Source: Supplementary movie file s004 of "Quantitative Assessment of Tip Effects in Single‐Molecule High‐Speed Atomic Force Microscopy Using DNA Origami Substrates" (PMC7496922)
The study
The authors use triangular DNA origami carrying biotin as a cell-free, single-molecule assay. They image it by high-speed AFM at different line rates and set point ratios to ask whether the scanning tip affects streptavidin-biotin binding.

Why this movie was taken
It is one of a series at different scan settings. Each triangle has a single biotin in the centre of each of its three trapezoids and a biotin pair at one corner of each, giving three monodentate and three bidentate sites. The origami lie on mica in liquid with excess streptavidin, incubated for at least 1 h beforehand. There is no fluorescent label: the image is AFM, with brighter colour presumably meaning higher; bound streptavidin appears as spots on the triangles. Single panel, 1×1 µm, free amplitude 3.3 nm. The printed clock runs from 12 to 587 s, about 12.5 s per frame, which fits a line rate of 40 Hz; set point ratio probably 0.7 (file order; not labelled). Scale bar 200 nm.

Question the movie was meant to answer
Does streptavidin occupancy of the single-biotin and paired-biotin sites change or stay the same during continuous scanning at this setting?

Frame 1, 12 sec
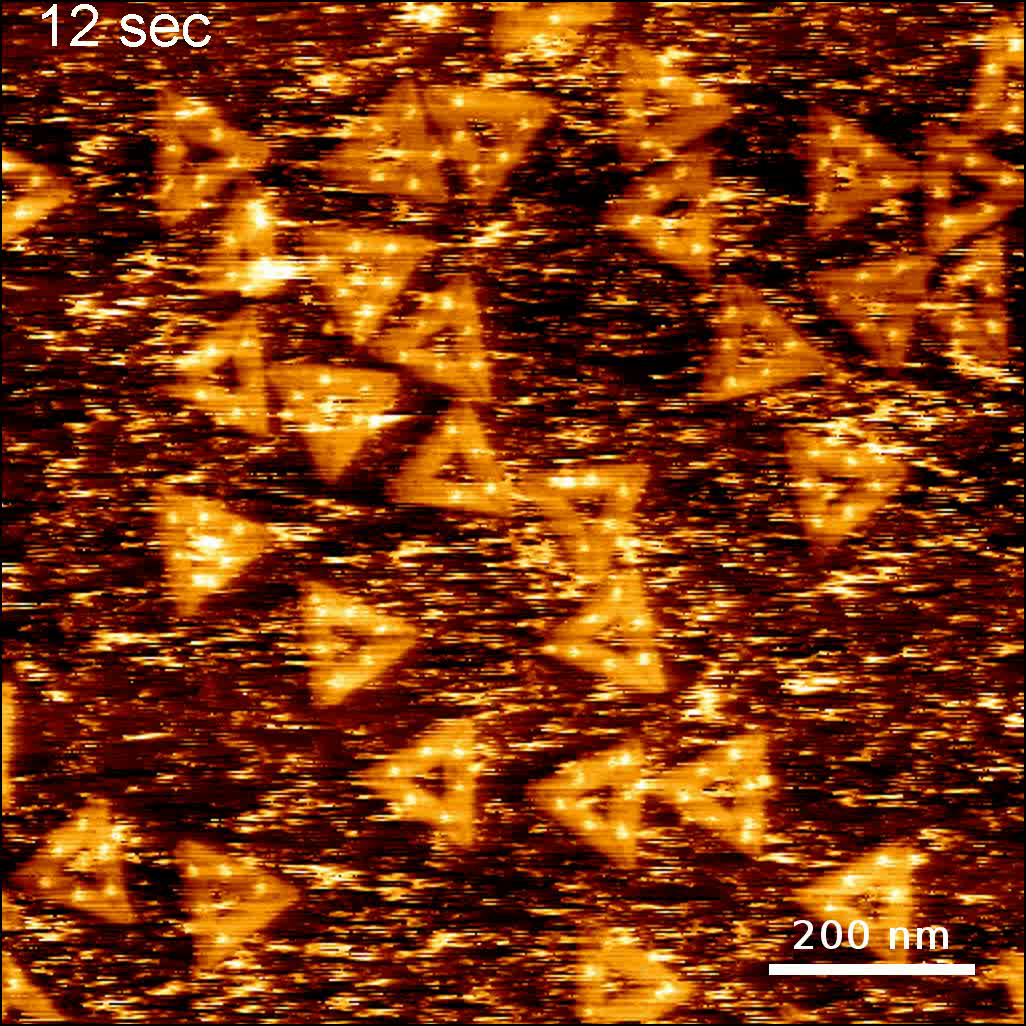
Each triangle is a folded DNA sheet about 120 nm on a side, serving as a molecular pegboard. Its three trapezoids each offer streptavidin a single biotin at the centre and a biotin pair at one corner. Streptavidin is a tetramer with four biotin pockets, so one protein can grip a pair with two pockets, and if one bond opens the other can hold it until rebinding. In other work, a single biotin bond already lasts hours to days, so spontaneous loss should be rare over the ten minutes of this movie. Sites that empty would therefore point to force from the tapping tip, although free streptavidin could refill them.

After at least an hour of incubation, binding is well advanced: most triangles carry several compact raised spots, many on the arms around the central opening, consistent with individual bound streptavidins. Some expected positions show no clear spot, perhaps because a biotin strand is missing or accessible biotin is unoccupied; one frame cannot tell these apart. The triangles are intact and lie flat, probably held to mica by divalent cations. Between them, short streaks along the scan lines suggest loosely adsorbed streptavidin moving during imaging or pushed by the tip, and some obscure sites, so occupancy needs checking over successive frames.

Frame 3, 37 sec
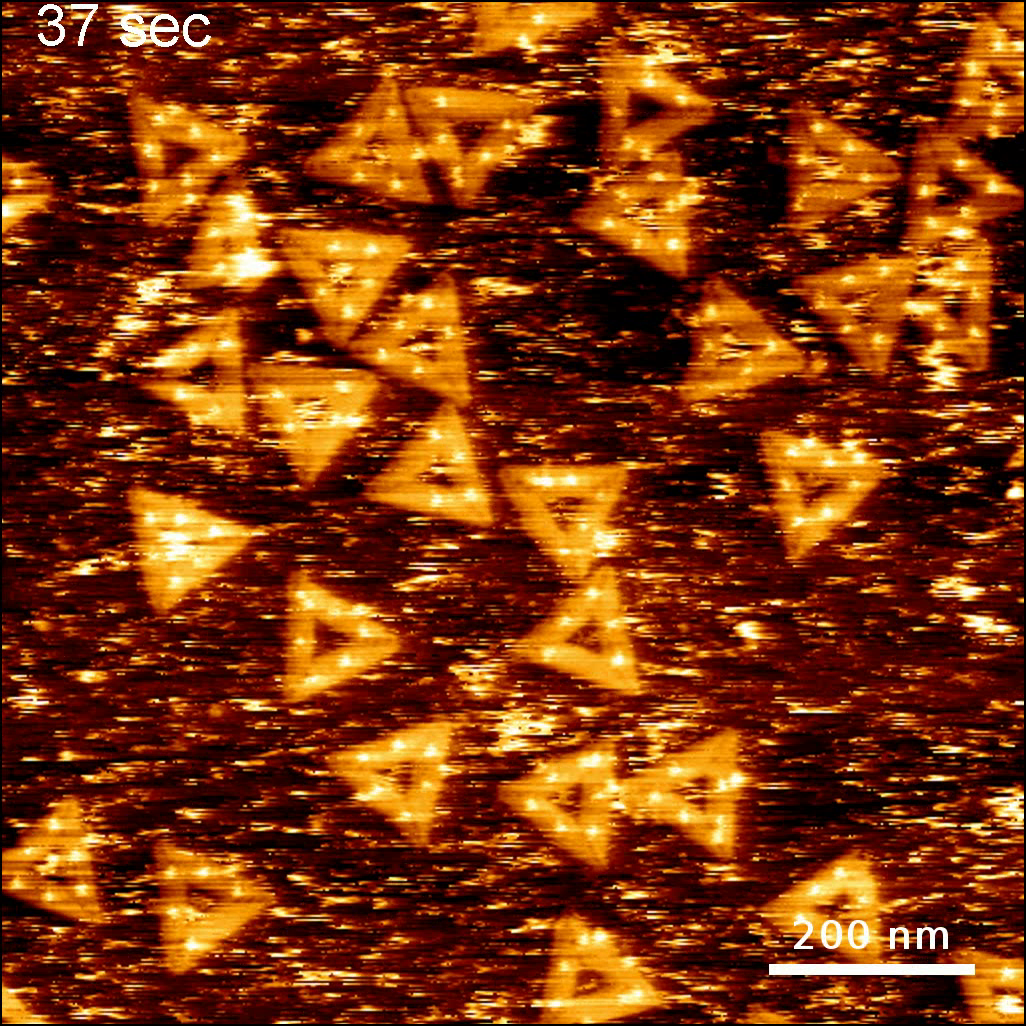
Most streptavidin stays on the origami over these two further scans: nearly all spots reappear at the same places on their arms, and most that fade at 25 s are back by 37 s. Such a fading cannot be read one way. A protein on a flexible linker can swing under the tip, or a scan line can miss it, but 12.5 s between scans also leaves time for one protein to leave and another to bind from the excess in solution; on other biotinylated origami, faster imaging saw streptavidin come and go within seconds (PMC11475364). One single-biotin site has lost its spot by 37 s, on the upper-right arm of the triangle at the left edge of the upper-right group, and needs following.

The DNA-mica contacts also give way. All triangles shift together, which is drift, but the one beside the touching pair also turns about 10° clockwise, keeping its shape. Its cation bridges probably break and re-form piecemeal, perhaps helped by the tip.

Between triangles, raised patches come and go, consistent with weakly adsorbed protein. A bright cluster on one arm of a downward-pointing triangle persists from 25 s, possibly extra streptavidin stuck nonspecifically, and it hides the sites beneath.

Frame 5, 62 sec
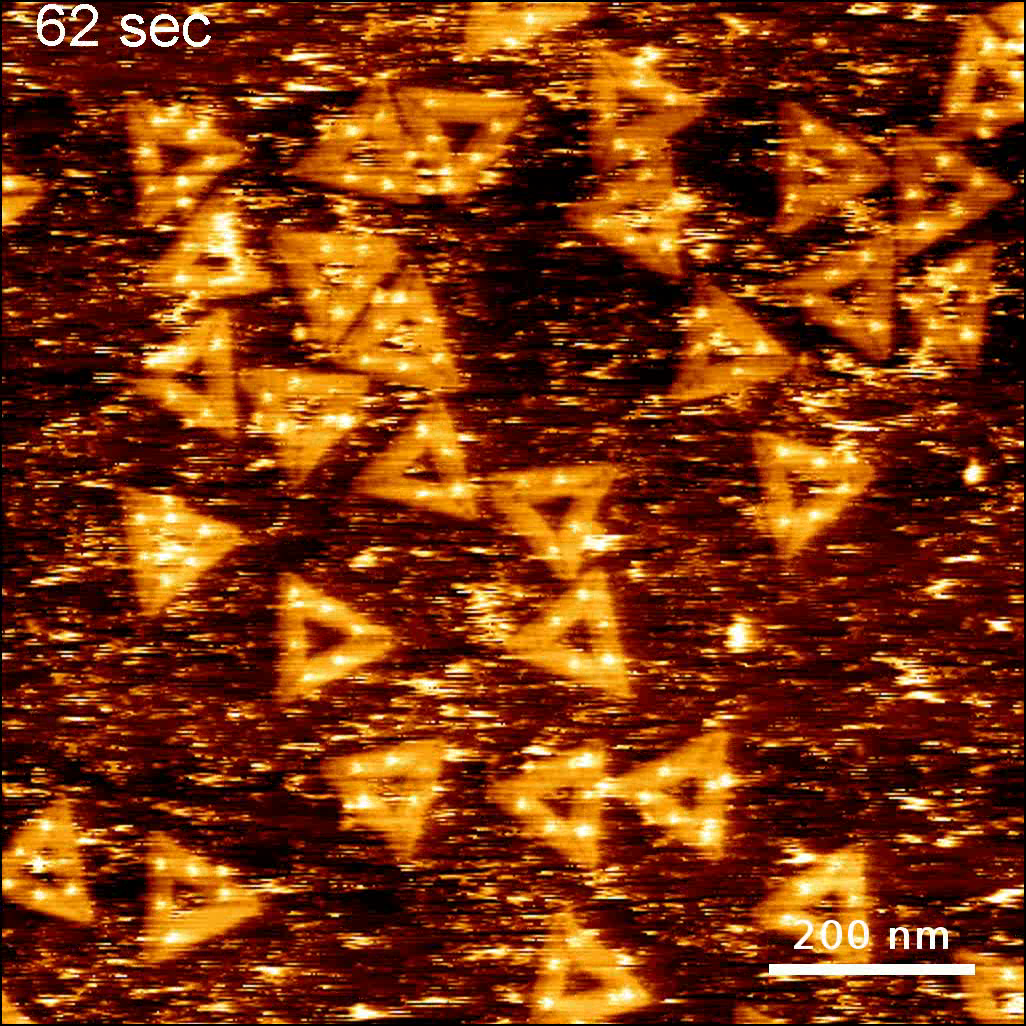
Most streptavidin stays bound while the DNA platforms turn beneath it, so a whole origami can slip on mica without shedding its protein. In the crowded group at upper right, one triangle pivots anticlockwise by roughly 15°. One in the upper-left group turns anticlockwise by about 10°, and each keeps its shape and several raised spots. The touching pair near the top closes part of its gap. Different motions in different triangles rule out drift alone; thermal rotation and nudging by the tip both remain possible.

A few sites do empty. The single-biotin site on the upper-right arm of the triangle at the left edge of the upper-right group has now been bare for three scans, while the other spots on that triangle stay. That looks like a streptavidin that has left, not a missed scan line. A second candidate lies on the downward-pointing triangle with the cluster: of two spots on its upper arm, one fades and is absent at 62 s, which a briefly displaced protein could also explain.

The cluster persists there, but loose material partly clears from an obscured upper-left triangle, revealing its central opening. That clearing looks like redistribution of weakly adsorbed protein, not loss from biotin.

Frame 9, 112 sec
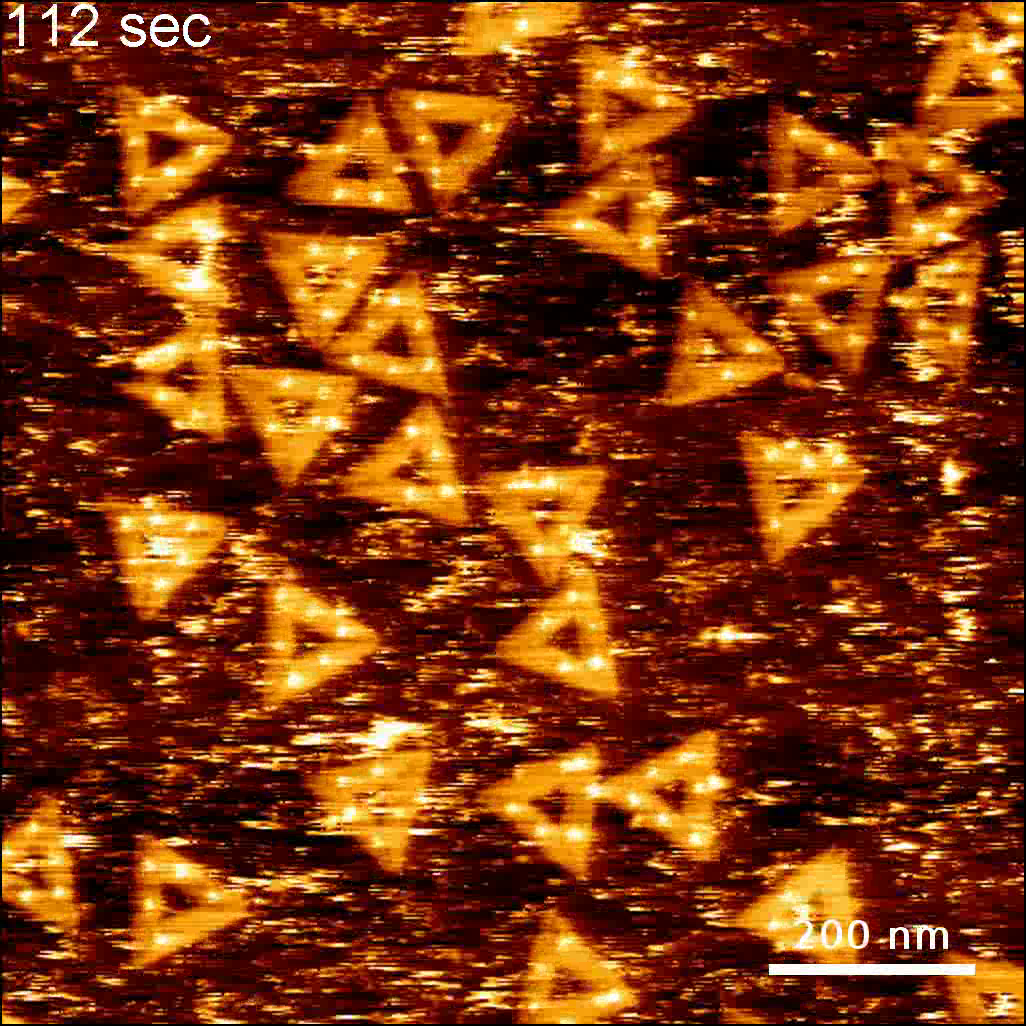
Most streptavidin holds its biotin sites while the DNA platforms keep slipping on mica. On the isolated right-pointing triangle left of centre, about six spots, two per arm, recur through these scans, so its single- and paired-biotin sites both appear to stay filled. On the triangle with the cluster, the upper arm again shows two clear spots; a displaced protein, or unbinding with refilling, could explain the gap at 62 s. By contrast, the single-biotin site on the triangle at the left edge of the upper-right group stays bare to 112 s, a minute and a quarter after it emptied, so not every site refills at once.

The largest rotation so far comes from the upper-left triangle that was covered in loose material: it turns roughly 40° clockwise between 50 and 100 s, just as that material thins, so the load may have helped to hold it or the tip to push it. The touching pair near the top separates into two clear triangles. The triangle at far left turns somewhat anticlockwise in the last scan, while the one below and right of the six-spot triangle rocks back and forth. Weak cation bridges that break and re-form would allow this.

Loose material, probably protein, collects beside the rocking triangle at 87 s, mostly clears by 100 s and reappears at 112 s.

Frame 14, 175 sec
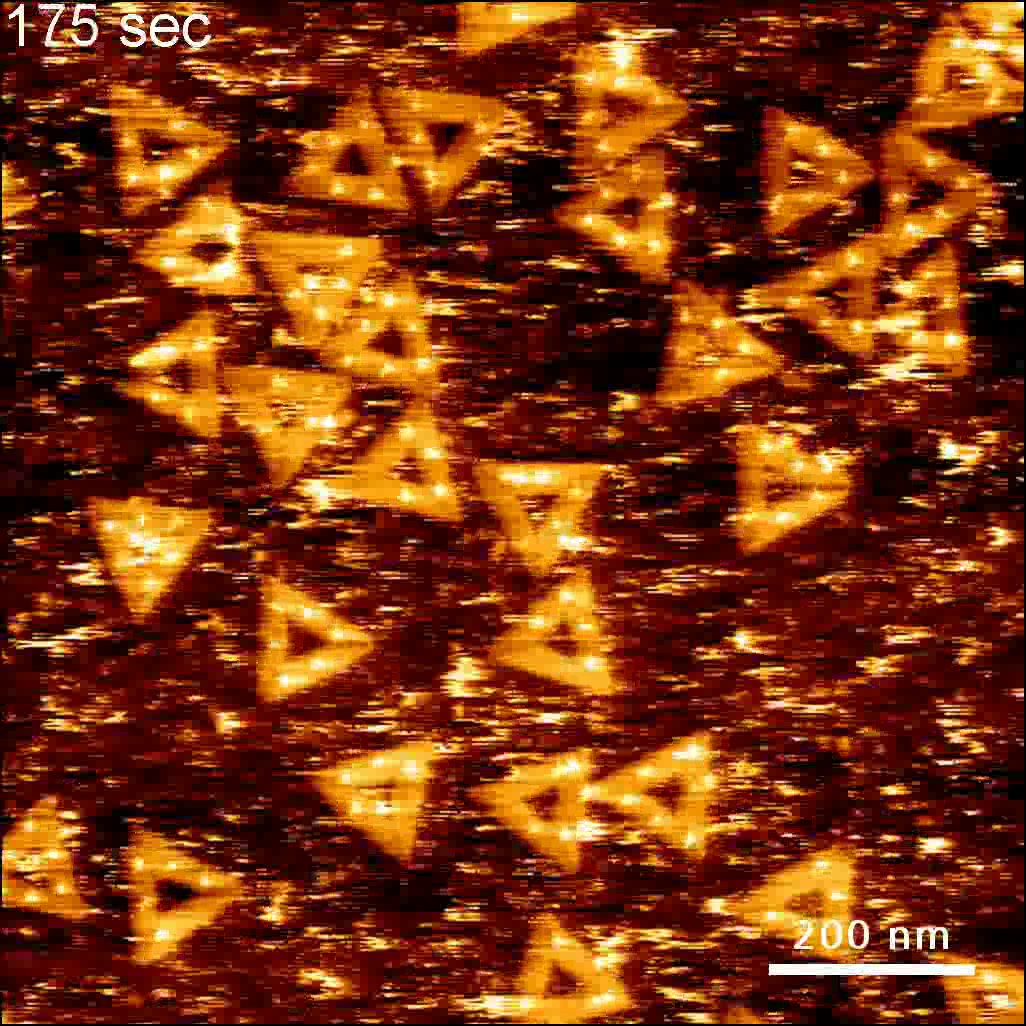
Individual sites exchange streptavidin while overall occupancy stays high. The single-biotin site at the left edge of the upper-right group, bare since 37 s, refills at 125 s and stays filled, as expected with free streptavidin in excess. In the same scan two sites empty on the left triangle of the close pair: the biotin pair near its outer tip and the single biotin on the arm facing its partner. Both stay bare to 175 s while the spots beside them remain, so these are losses, not a blurred scan. On the triangle below the cluster, the single biotin of the lower arm is bare from 162 s. A paired site can thus empty too, either because both bonds opened or because one of its biotin strands was missing.

The platforms keep reorienting and carry most of their protein along. In the crowded upper-right group, the two lower triangles each turn anticlockwise by roughly 10–15°, with small reversals, and by 175 s the left one meets the triangle above it. The triangle right of centre turns about 12° clockwise by 150 s. The downward-pointing triangle in the upper-left group closes the gap with its lower-right neighbour. Thermal and tip-driven motion remain inseparable.

The cluster near the centre fluctuates and is somewhat smaller at 175 s, which suggests loosely attached extra protein.

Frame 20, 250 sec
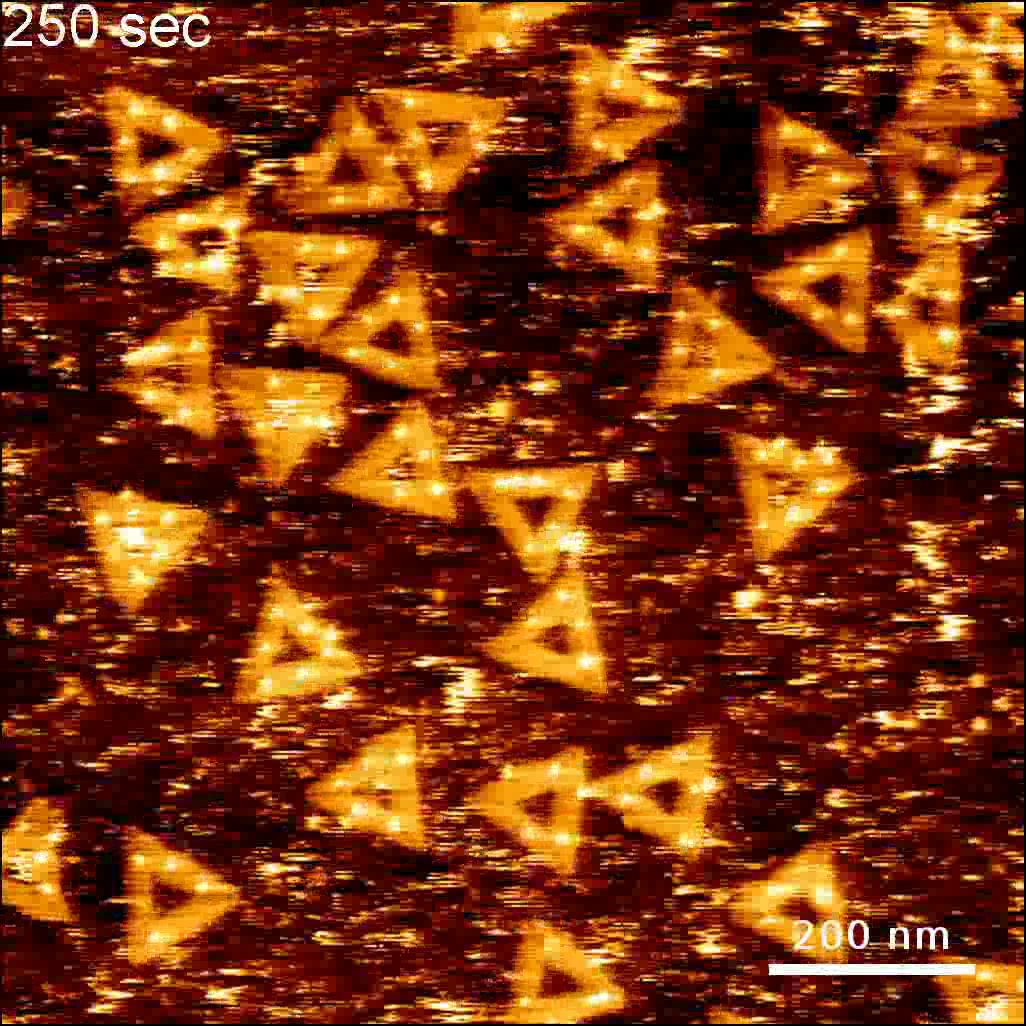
Several emptied sites stay empty while most others hold, so streptavidin is being lost from individual biotins. Both bare sites on the left triangle of the close pair, and the bare lower-arm site on the triangle below the cluster, remain unfilled at 250 s. The triangle at the left edge of the upper-right group loses the spot at its right-hand corner pair after 200 s, and that site is still bare 50 s later. Single and paired sites are both affected.

The platforms slip in discrete steps. The six-spot triangle turns about 12–15° clockwise between 175 and 187 s and a little more by 200 s, then largely holds its new orientation and still carries spots. That jump and pause fit several cation bridges letting go almost together before new ones form; a tip push could also be responsible. The lower-centre triangle turns about 18° anticlockwise between 200 and 212 s, and the left of the upper-central pair turns a similar amount the same way by 250 s, so this is not shared drift. The triangle right of centre is back at its earlier orientation by 200 s.

The contacts noted at 175 s prove reversible. Gaps reopen within both the upper-left and upper-right groups, so neighbours had abutted without joining stably. The cluster is prominent again and still hides the sites beneath.

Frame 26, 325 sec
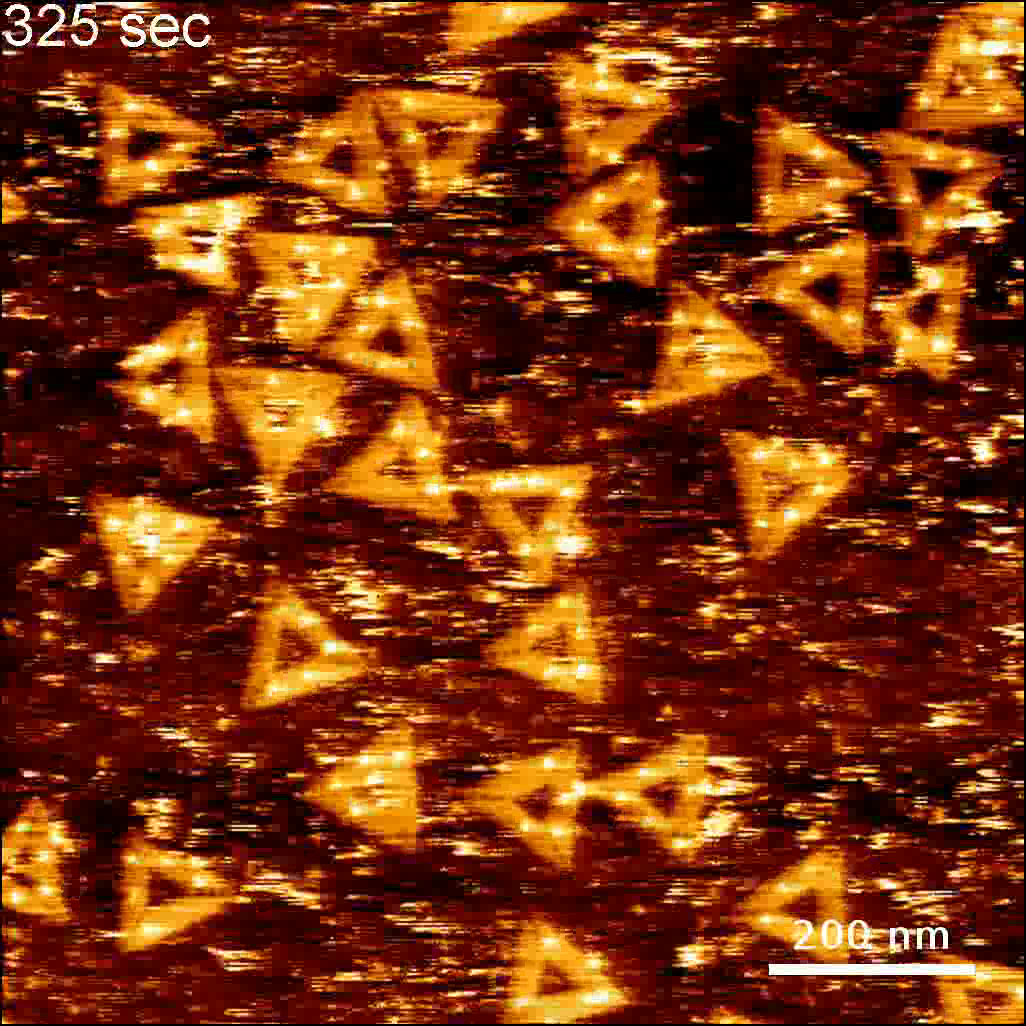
Streptavidin now refills some bare sites while others empty, so exchange, not simple stability, describes the system. On the left triangle of the close pair, the single biotin facing its partner is filled again from 287 s, about 160 s after it emptied. The lower-arm site on the triangle below the cluster refills at 312 s after a similar wait. Waits of minutes despite free streptavidin suggest that rebinding is slow at some sites, perhaps because the linker is hidden against the DNA. Meanwhile a corner-pair spot is lost at 312 s on the triangle at the right of the upper-left group, and the left-arm centre of the six-spot triangle is bare at 325 s, too recent to judge.

The triangle right of centre keeps almost the same orientation, and spots recur along its upper and lower-right arms while loose patches around it come and go between scans.

Rotation is often reversible. The six-spot triangle swings clockwise at 287 s, then turns back. The triangle left of the close pair pivots about 15° anticlockwise by 312 s and returns by 325 s. Some cation bridges may act as temporary pivots while others re-form.

The close pair stays corner-to-arm, with raised spots at the contact. A streptavidin with spare pockets could be bridging biotins on both, but simple crowding would look similar.

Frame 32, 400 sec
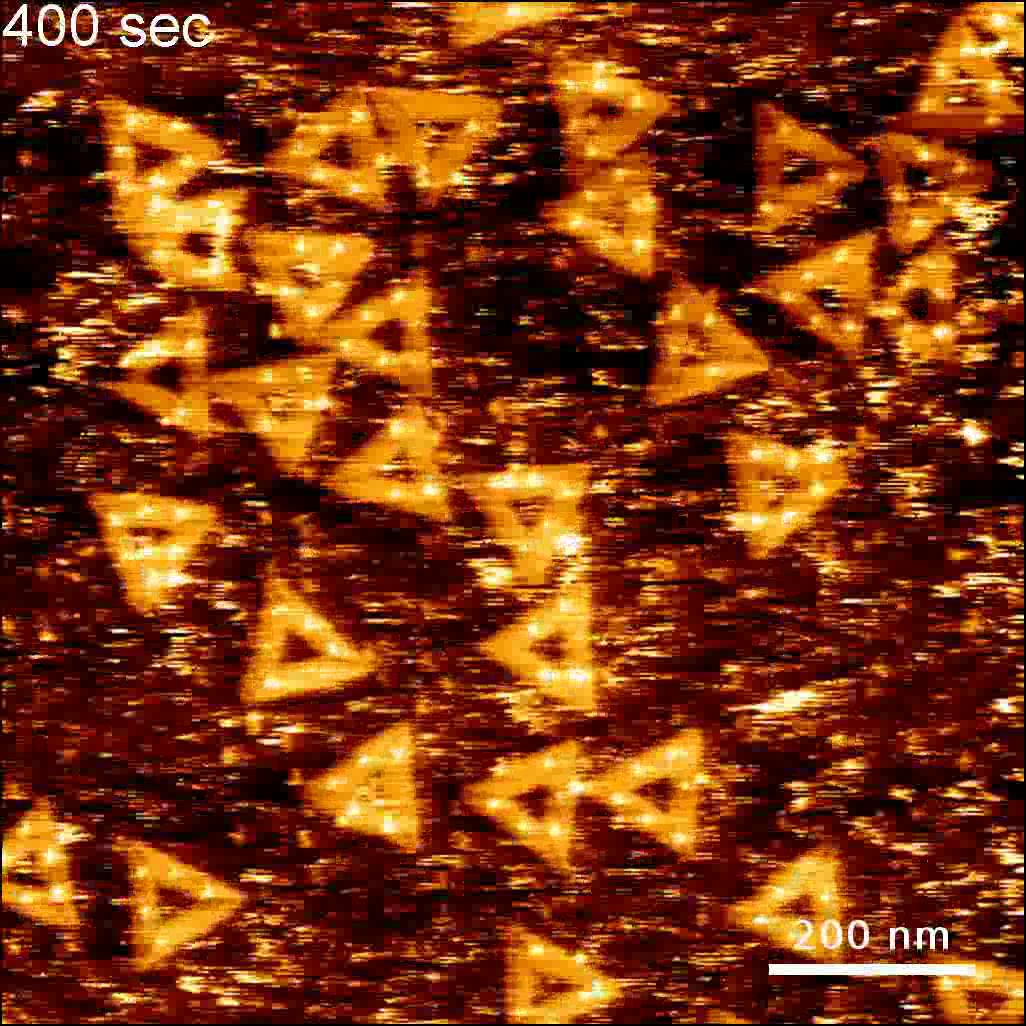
Streptavidin keeps exchanging, and single-biotin sites now lose more than they regain. The right triangle of the upper-central pair loses the single biotin on its left arm after 362 s, a triangle at the left of the upper-left group loses a central spot after 350 s, and the six-spot triangle, whose left-arm centre has stayed bare since 325 s, lacks its lower-arm centre at 400 s. In the other direction, the biotin pair near the outer tip of the close pair's left triangle refills at 362 s after four minutes empty. About 39 of 57 single sites that can be scored are filled at 400 s, against 42 at 325 s, while paired sites hold at about 44.

The triangle right of centre barely turns and keeps recurrent spots on its upper and lower-right arms. In the open area below it, loosely adsorbed patches appear and disappear within one or two scans.

Mica contacts remain labile. The triangle below the cluster turns about 13° clockwise by 337 s and then holds. In the upper-left group, the lower downward-pointing triangle turns roughly 15° anticlockwise in the last scan, meeting its left neighbour, and the two triangles above come into contact. The two upper-central triangles narrow their gap. The close pair stays corner-to-arm throughout, still compatible with either a streptavidin bridge or crowding.

